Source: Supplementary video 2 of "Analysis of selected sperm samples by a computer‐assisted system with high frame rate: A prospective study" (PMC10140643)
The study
The authors take leftover semen from men attending an infertility clinic, select sperm by density gradient centrifugation (45% and 90% layers, then a rinse), and compare two ways of measuring concentration, motility and percentage of progressively motile sperm: by eye under a microscope, and with a computer-assisted sperm analysis system running at 85 frames per second.

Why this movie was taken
It is one of two example recordings of selected human sperm. Five microlitres of suspension were loaded into a counting chamber kept at 37 °C, and the system focused automatically and recorded the motion. The sample's concentration is not given. It is a single greyscale-looking view; no stain or fluorescent marker is described, and the frames shown carry no tracks, labels, clock or scale bar. Besides sperm, the paper says impurities can be present in such fields. The system scans at 85 Hz, but the paper does not state this file's playback speed.

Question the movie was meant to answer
How do the selected sperm in this sample move, and how feasible is it to count them by eye?

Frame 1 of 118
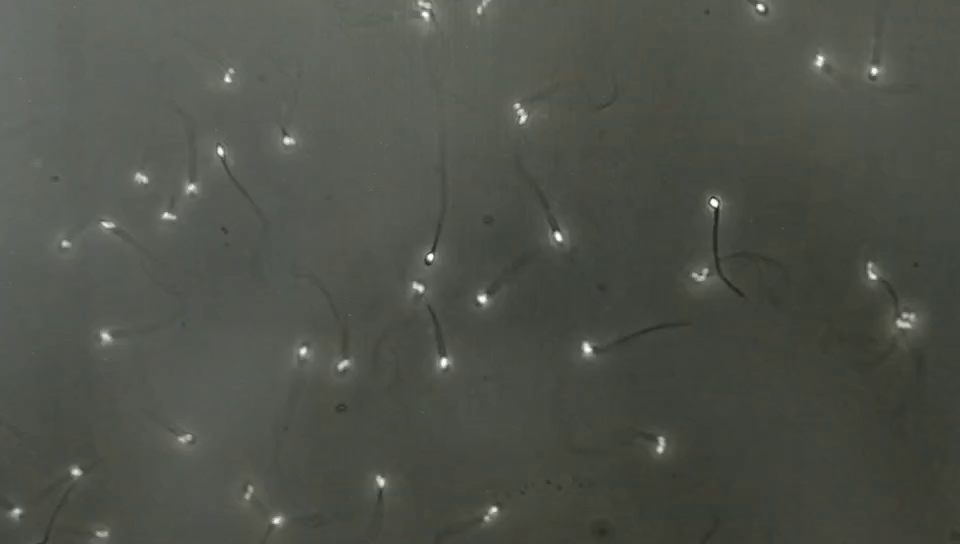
These are human sperm, each built to carry a compact nucleus with a single flagellum. Mitochondria wrapped around the midpiece, together with glycolysis along the tail, supply ATP to axonemal dyneins. The dyneins slide microtubule doublets, bending waves run toward the tail tip, and the cell is pushed head first. The density gradient favours mature cells with condensed chromatin and little residual cytoplasm, and leaves most debris and other cells behind. The recording asks how well these selected cells swim at 37 °C, and whether an observer can count them while they move.

Roughly three dozen sperm lie scattered and mostly separate, pointing in many directions, so there is no sign of a shared heading or widespread clumping. Their dense heads refract strongly and look bright, while the thin flagella are faint. Many tails are smeared or fade away from the head, and several heads appear doubled, which probably reflects movement or rolling during blended exposures, though defocus could contribute. One sperm right of centre has a sharply defined, gently bent tail, so it may be slow or simply in focus. A few small, tailless particles are probably residual impurities. One frame cannot establish motility; displacement in later frames must do that.

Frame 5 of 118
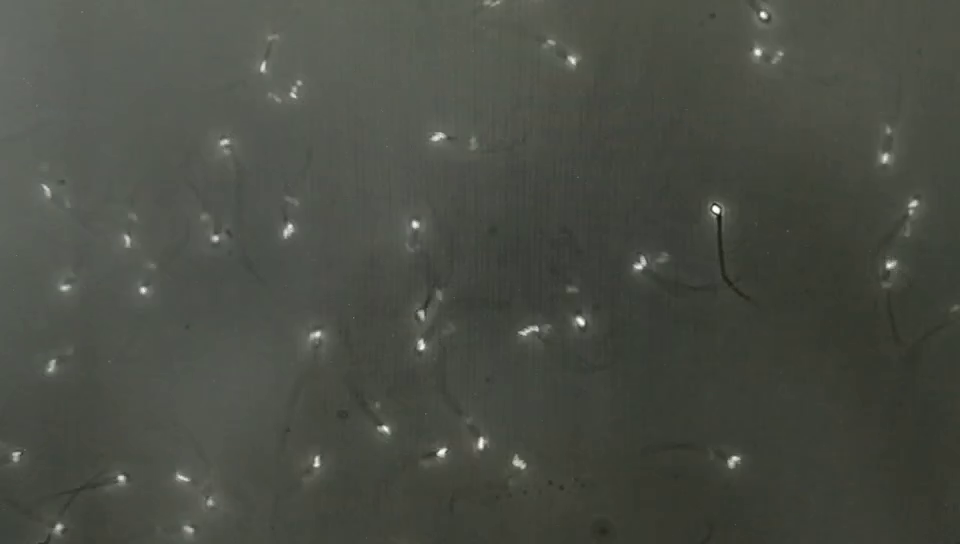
Most of these selected sperm are actively swimming: their flagella drive them head first by several head lengths, up to most of a visible tail length, along gently curved paths in many directions. Small tailless particles shift only slightly, so bulk flow cannot explain this travel. Dynein-driven bending is presumably powering it, although individual beats are not resolved here. Several heads leave jagged or multi-lobed images, consistent with the head yawing or rolling against the tail's beat.

The sperm with the sharp, bent tail keeps its bend and nearly holds its place among the particles, which all shift together as the whole view moves. It tilts by only a few degrees, without a beat, so it is probably immotile and passively rocked. Another near the upper edge barely moves, and a few on the left make little net progress, so motility is mixed.

Many doubled heads are pairs spaced along the direction of travel, supporting frame blending over defocus. With these ghosts, and with two swimmers converging near the centre, counting by eye could easily count cells twice or confuse their identities.

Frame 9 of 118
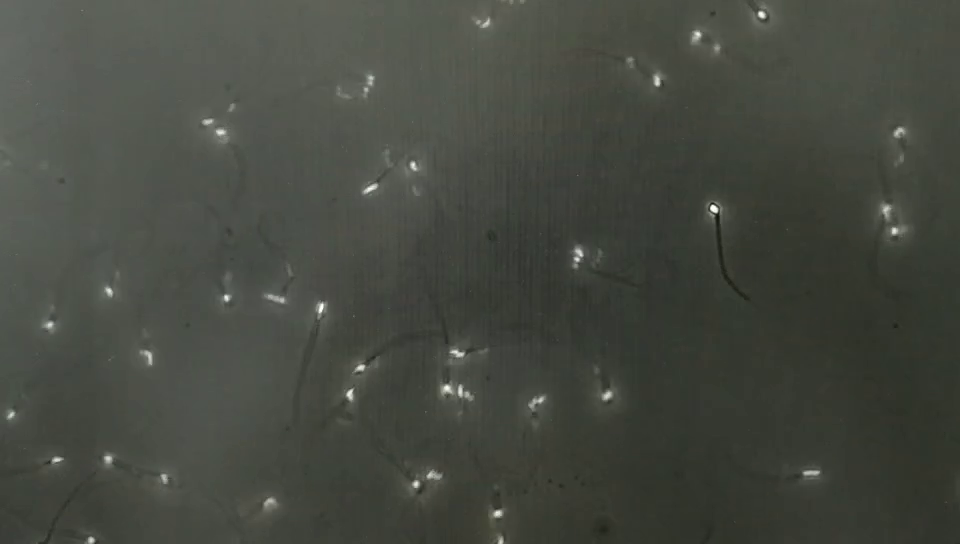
Most of these sperm hold a forward course, so their motility is progressive rather than twitching in place. Over these four frames the swimmers typically advance several head lengths, with their flagella trailing, while small particles barely move. One cell crossing the centre shows its propulsion unusually well: its flagellum bows to one side, then arches to the other as the head keeps advancing. That reversal is what alternating dynein activity on opposite sides of the axoneme should produce, though frames this sparse cannot give a beat frequency.

The converging pair separates, one cell going lower left and the other downward, so they did not stick. Another swimmer passes beside a sperm at upper left whose tail changes shape while its head makes little headway, suggesting weak, non-progressive motility. The sharp-tailed cell still looks immotile. Most other left-hand sperm now clearly advance, so the earlier impression of little progress there was too broad.

Crossings and cells swimming past the field edges make a live count by eye depend on when each area is scanned.

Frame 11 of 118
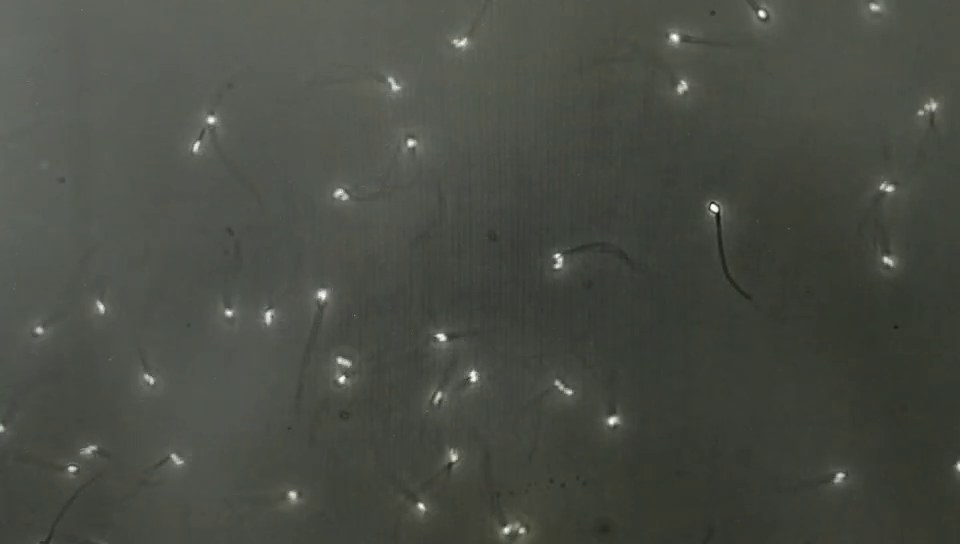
The sperm keep swimming progressively, typically advancing about two to three head lengths in two frames, while the small particles hold position. The cell right of centre shows how the beat moves the head: as it travels left, its flagellum changes from nearly straight to arched, and its head image splits into lobes stacked across the path. That fits side-to-side yaw as the head recoils against the tail's side force, though rolling could contribute.

Two heads that were nearly touching at lower centre have swum well apart, while another pair left of centre has drawn close. These look like chance encounters rather than agglutination. The upper-left cell I called non-progressive does move forward, only slowly. The sharp-tailed sperm and the one at the upper edge still stay put.

At lower left a flagellum stays in place after the head beside it swims off, so it probably belongs to a sperm mostly outside the field. Together with cells crossing the edges, this makes counting by eye less certain.

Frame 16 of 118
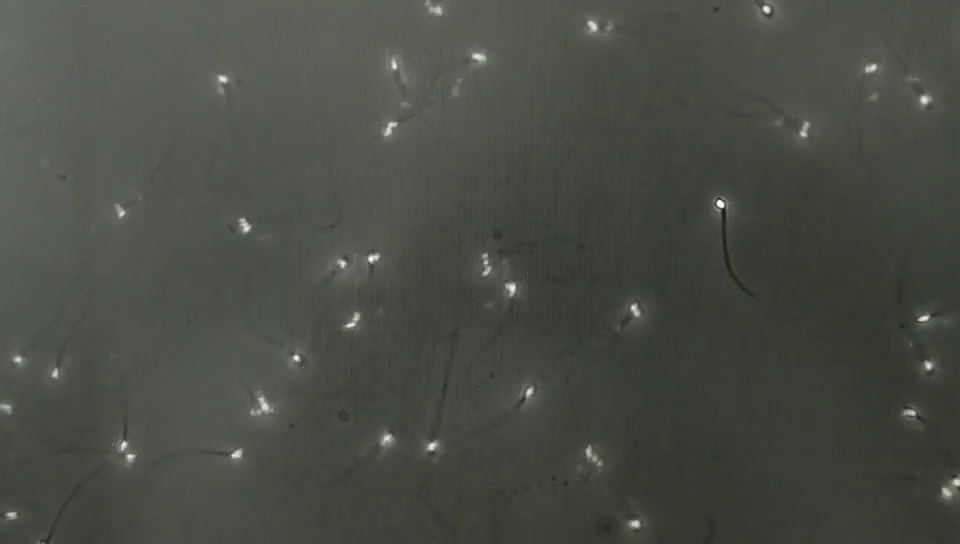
Most of the sperm keep swimming progressively, but they differ in how well they turn flagellar beating into distance. Left of centre, a fast cell covers about one tail length and draws level with a slower cell that advances only about a third as far. That spread probably reflects differences in beat frequency, amplitude or waveform, which are not resolved here. The central swimmer holds a straight leftward course while its head image stays split across the path, so the yaw recurs with the beat.

At the upper left, three swimmers come together and part again, with two heads briefly side by side, which further argues against agglutination. Two other sperm have just met beside the stationary tail at lower left. A bright head at the lower edge supports that tail being a whole, probably immotile sperm.

The sharp-tailed and upper-edge sperm nearly hold their places among the particles, so both look immotile; the shift they share with them is the whole view moving. Merging heads, together with blended frames that duplicate moving cells, could bias a visual count either way.

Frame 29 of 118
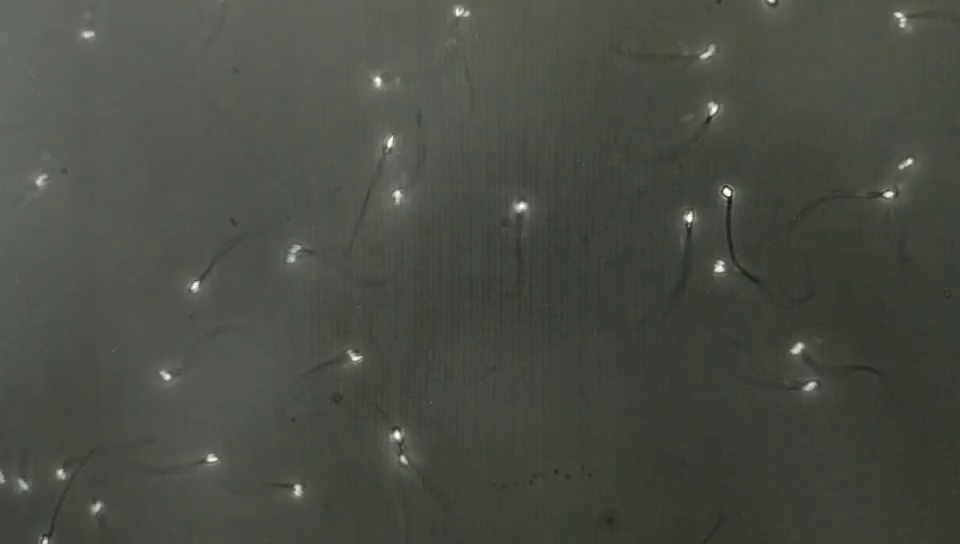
The motile sperm keep progressing and have redistributed widely, while the immotile cells show no beat during close encounters. Two swimmers cross the sharp-tailed sperm's flagellum in opposite directions, first one heading right, then one heading left, and neither is caught. The second is now just left of that flagellum, with its own tail apparently still trailing across it. The immotile cell tilts back and forth by several degrees over the interval, and its outer tail swings about eight degrees as the second swimmer comes off it. The slow, smooth motion is probably a passive response to contact or flow, because no bending wave follows.

At lower left, more of the bright head at the base of the stationary tail is now in view, strengthening the reading of a whole, immotile sperm. The slow upper-left cell has crept out of the upper edge. Two heads meeting at lower centre came from different directions, so this is probably another chance encounter.

The visible count falls from just under forty to about thirty as lower-right swimmers disperse, some probably beyond the edge. A count by eye therefore depends on the moment chosen, even without any change in the sample's concentration.

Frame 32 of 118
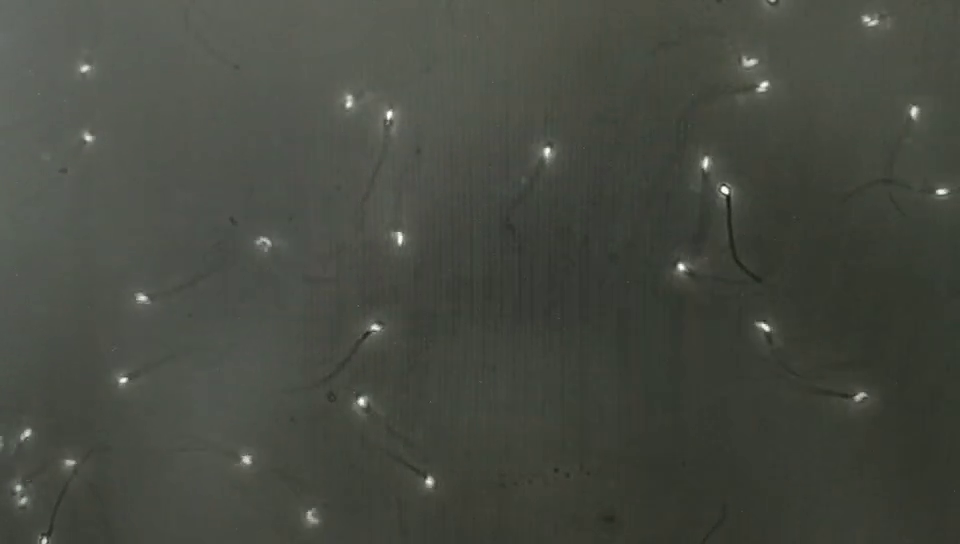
The motile sperm keep swimming independently, and the close meetings resolve as cells passing each other. At lower centre the two heads separate, one going up and left and the other down and right, with their tails now lying between them. A pair on the lower right parts the same way. Free separation with no shared motion argues further against head-to-head or tail-to-tail agglutination.

The swimmer left of the sharp-tailed sperm moves on, dragging its flagellum past that tail. The faint extension beyond the immotile tail goes with it, so that part was overlap, but the bend itself remains. Another swimmer passes close to the immotile head without eliciting any beat.

The central cell swings from upward to up and right as its straight tail becomes bent, so asymmetric beating or a turn of the cell is probably steering it. Just left of it, a slower cell advances only about half as far.

The immotile sperm at the top edge is almost out of sight because the whole view has shifted, not because it swam, and the count stays near thirty.

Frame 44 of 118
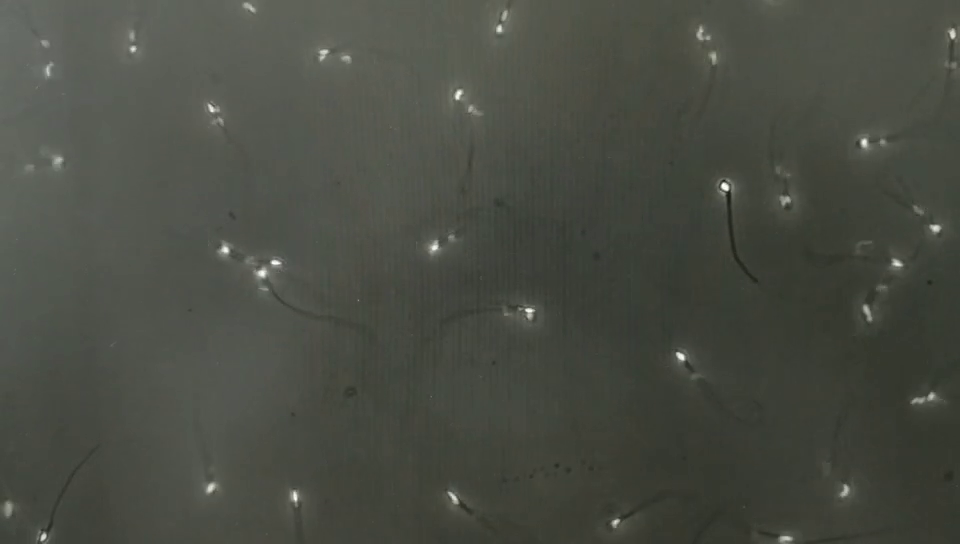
The motile sperm keep swimming independently, but they cannot be followed through the whole interval. Midway, one frame overlays two unrelated arrangements of swimmers, and afterwards only the immotile cells and particles are where they were. This is a cut to another moment of the recording, not a shared burst of speed.

Before the cut, the swimmer dragging its flagellum past the sharp-tailed sperm pulls clear. The outer part of that tail swings aside by roughly ten degrees, still without a travelling beat, so the swimmer probably pushed or pulled it passively, though a feeble active bend is possible. Any recovery is hidden by the cut.

After the cut, another swimmer lies beside that flagellum with its own tail crossing it. It continues right, its head splitting into lobes as it yaws or rolls, and comes away freely. Several sperm crowd together near the right edge, then spread apart on different courses. Three heads now meet left of centre, pointing different ways, so this too is probably chance, though they have not yet separated.

Moving heads often have a ghost while the immotile heads stay single, so a visual count of roughly thirty remains uncertain.

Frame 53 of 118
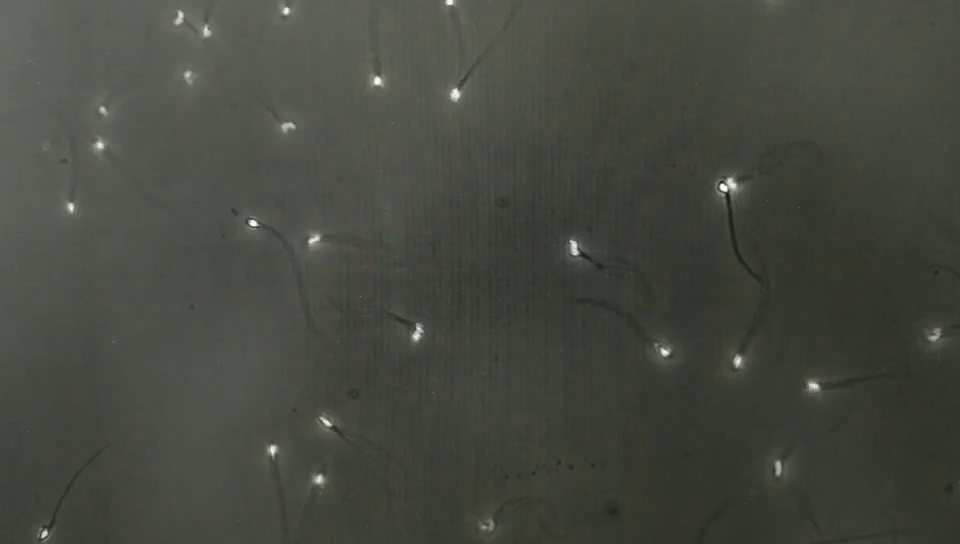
The swimmers' close meetings still end in separation, so the three heads that had met left of centre were probably a chance encounter: they have moved apart on different courses. Two sperm then met head-on near the centre, their images overlapped briefly, and they passed. The rightward one veered down and right, and the other turned more steeply upward before continuing left. Steric or hydrodynamic contact could have deflected them, although spontaneous turning is also possible.

One of the three progresses poorly. Its head swings from side to side and gains about half a tail length, while its flagellum changes from trailing sideways to arching below it. It beats actively, but probably with a waveform that gives little thrust.

A swimmer crosses the sharp-tailed sperm's tail tip, and the immotile cell tilts by about five degrees, moving the tip sideways by around half a head length. A passive nudge or flow from the swimmer fits. Another swimmer has just reached that immotile head, so separation there remains untested.

The visible count slips into the high twenties as the right side thins and the upper left fills, so a local count depends on both place and moment.

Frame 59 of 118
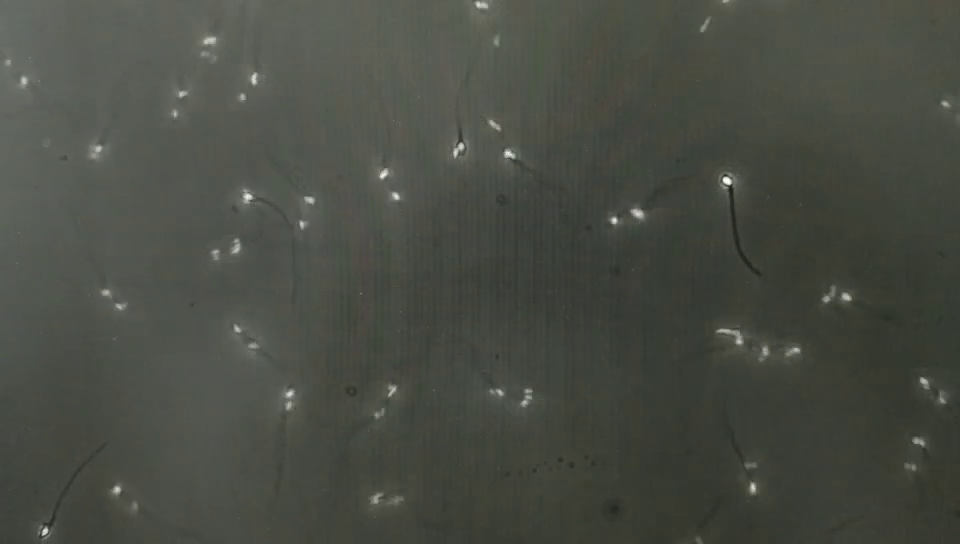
The motile sperm still pass other cells without sticking, and the untested contact at the sharp-tailed sperm is now resolved: the swimmer leaves that immotile head and heads left with its tail trailing. The swimmer crossing the tail tip also pulls away downward. With both swimmers clear, the immotile flagellum keeps its curve but the cell remains tilted, so the tip's shift was a real displacement and not only an overlapping tail. No beat follows, which fits a cell rocked passively by its neighbours.

Just below, two sperm meet almost head-on, lie side by side, then draw apart with their original directions kept. This again fits chance collision without agglutination.

The weak swimmer left of centre still beats unproductively. Its head swings right and back, gaining only about two head lengths while its flagellum stays arched below it, and one neighbour passes it to the left. A poor waveform is likely, though light tethering of the tail could look similar.

The blended current frame doubles most moving heads but not the immotile ones, so roughly thirty sperm give about fifty head images. Counting this still by eye would overcount motile cells selectively, inflating apparent motility too.

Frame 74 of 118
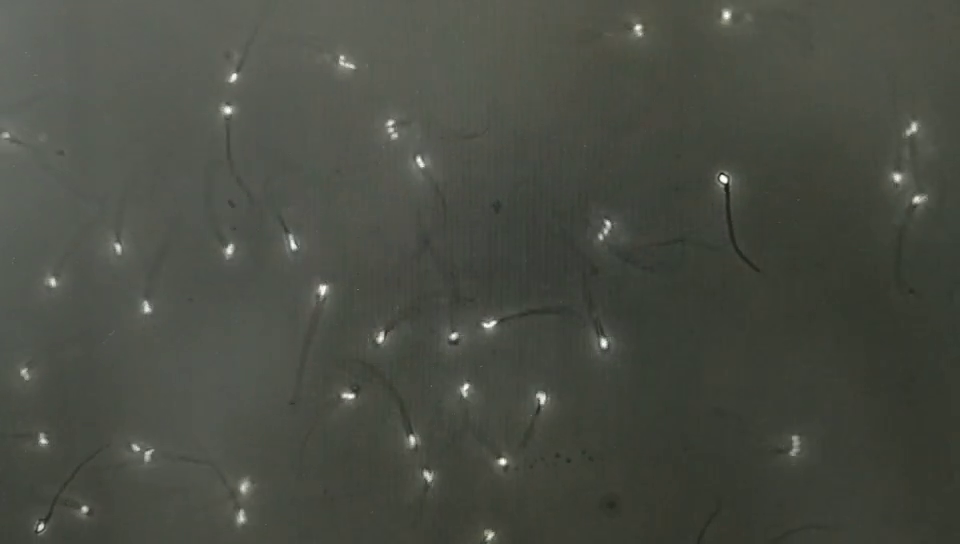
The selected sperm redistribute by swimming, without sign of aggregation, until the recording starts to show earlier moments again. Late in the interval the swimmers reach, cell by cell, the arrangement of the opening frame, and then repeat its first moves. The footage has looped: the cut seen before frame 44 was the clip's end meeting its start, so frames 38 to 66 come before frame 1 in real time. Later crossings and counts are therefore the same events seen again.

Before the repeat, a swimmer reaches the sharp-tailed sperm's tail tip from the right and moves up along that tail; as the repeat begins it crosses leftward and pulls clear. The immotile cell swings back from its tilt, then leans again, with no beat.

The weak swimmer makes headway, a little under one tail length over the interval, and its flagellum now trails behind the head. That argues against tethering. It becomes the slow upper-left cell of the opening frames, so both are one sperm with a low-thrust beat.

The visible count reaches the upper thirties, up from the mid-twenties near frame 53, showing how far one field varies.

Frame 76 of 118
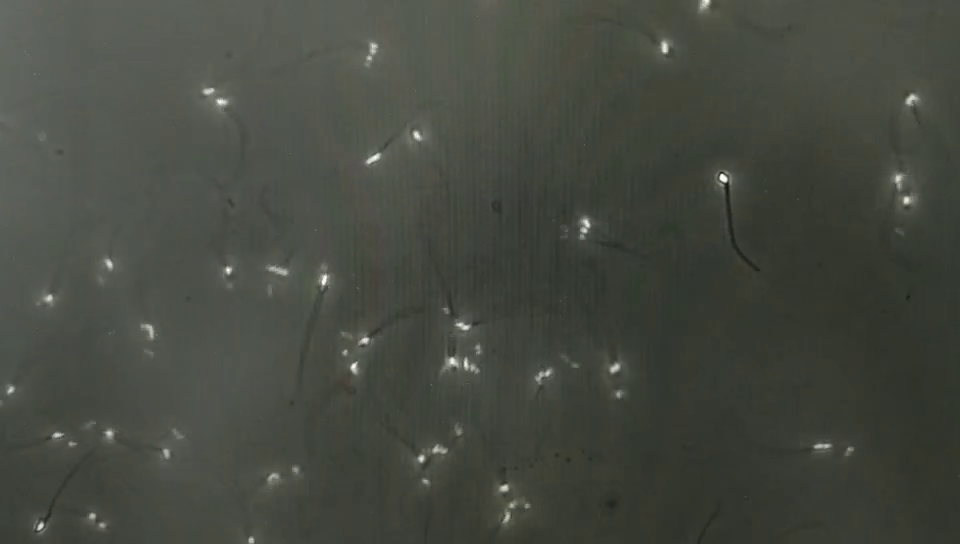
These sperm are repeating the moves already seen between frames 8 and 10, so this interval adds a second look and no new behaviour. At lower left, two heads that were almost touching again separate. Near the centre, one sperm heads left across another's flagellum while that second cell, heading down, comes close beside one heading up. That is a crowded moment but not adhesion, since each keeps its own direction and tail.

The sperm facing the weak swimmer shifts about two head lengths, down and to its left, so the heads now lie side by side. The weak swimmer gains less than one head length, again fitting a low-thrust beat. The lower-right sperm swims right as its head image changes from lobes across its path to a streak along it, consistent with yaw or rolling.

The two immotile cells remain in place among the particles. Fainter head images now lie ahead of many swimmers, showing blending with their next positions. The same sperm looked different in number on the first pass because different frames were blended, so ghosts alone can change a count made by eye.

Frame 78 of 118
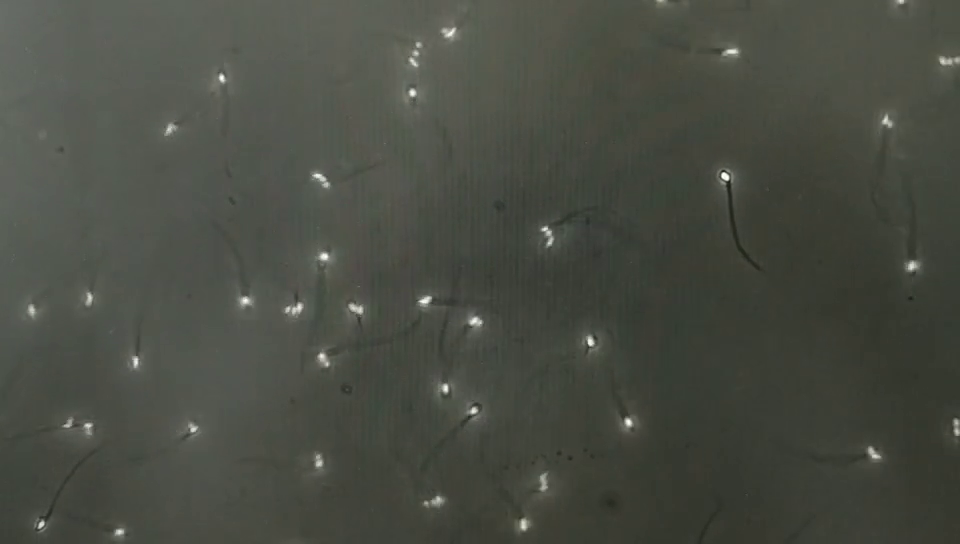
The motile sperm resolve their crowding by swimming through it, with no sign of adhesion, in a second showing of frames 10 to 12. The three cells that met near the centre part on their original courses, one left, one down and one up. At the right edge, an upward and a downward swimmer also separate, leaving their tails alongside each other.

The weak swimmer and the sperm beside it come apart too: the neighbour swims off down and left, while the weak cell gains one to two head lengths upward. Its head zigzags and its flagellum shifts from curved to nearly straight behind it, so the beat is active but still gives little thrust. The leftward swimmer right of centre arches its tail while its head lobes stack across the path, again fitting yaw.

The sharp-tailed sperm stays put, tilted by nearly the same amount as in the matching earlier frames, as expected for a repeat. A fixed flagellum at the lower edge may belong to a third immotile cell outside the field; the view has shifted enough to show it better than before. With fewer ghosts, the count is in the upper thirties.

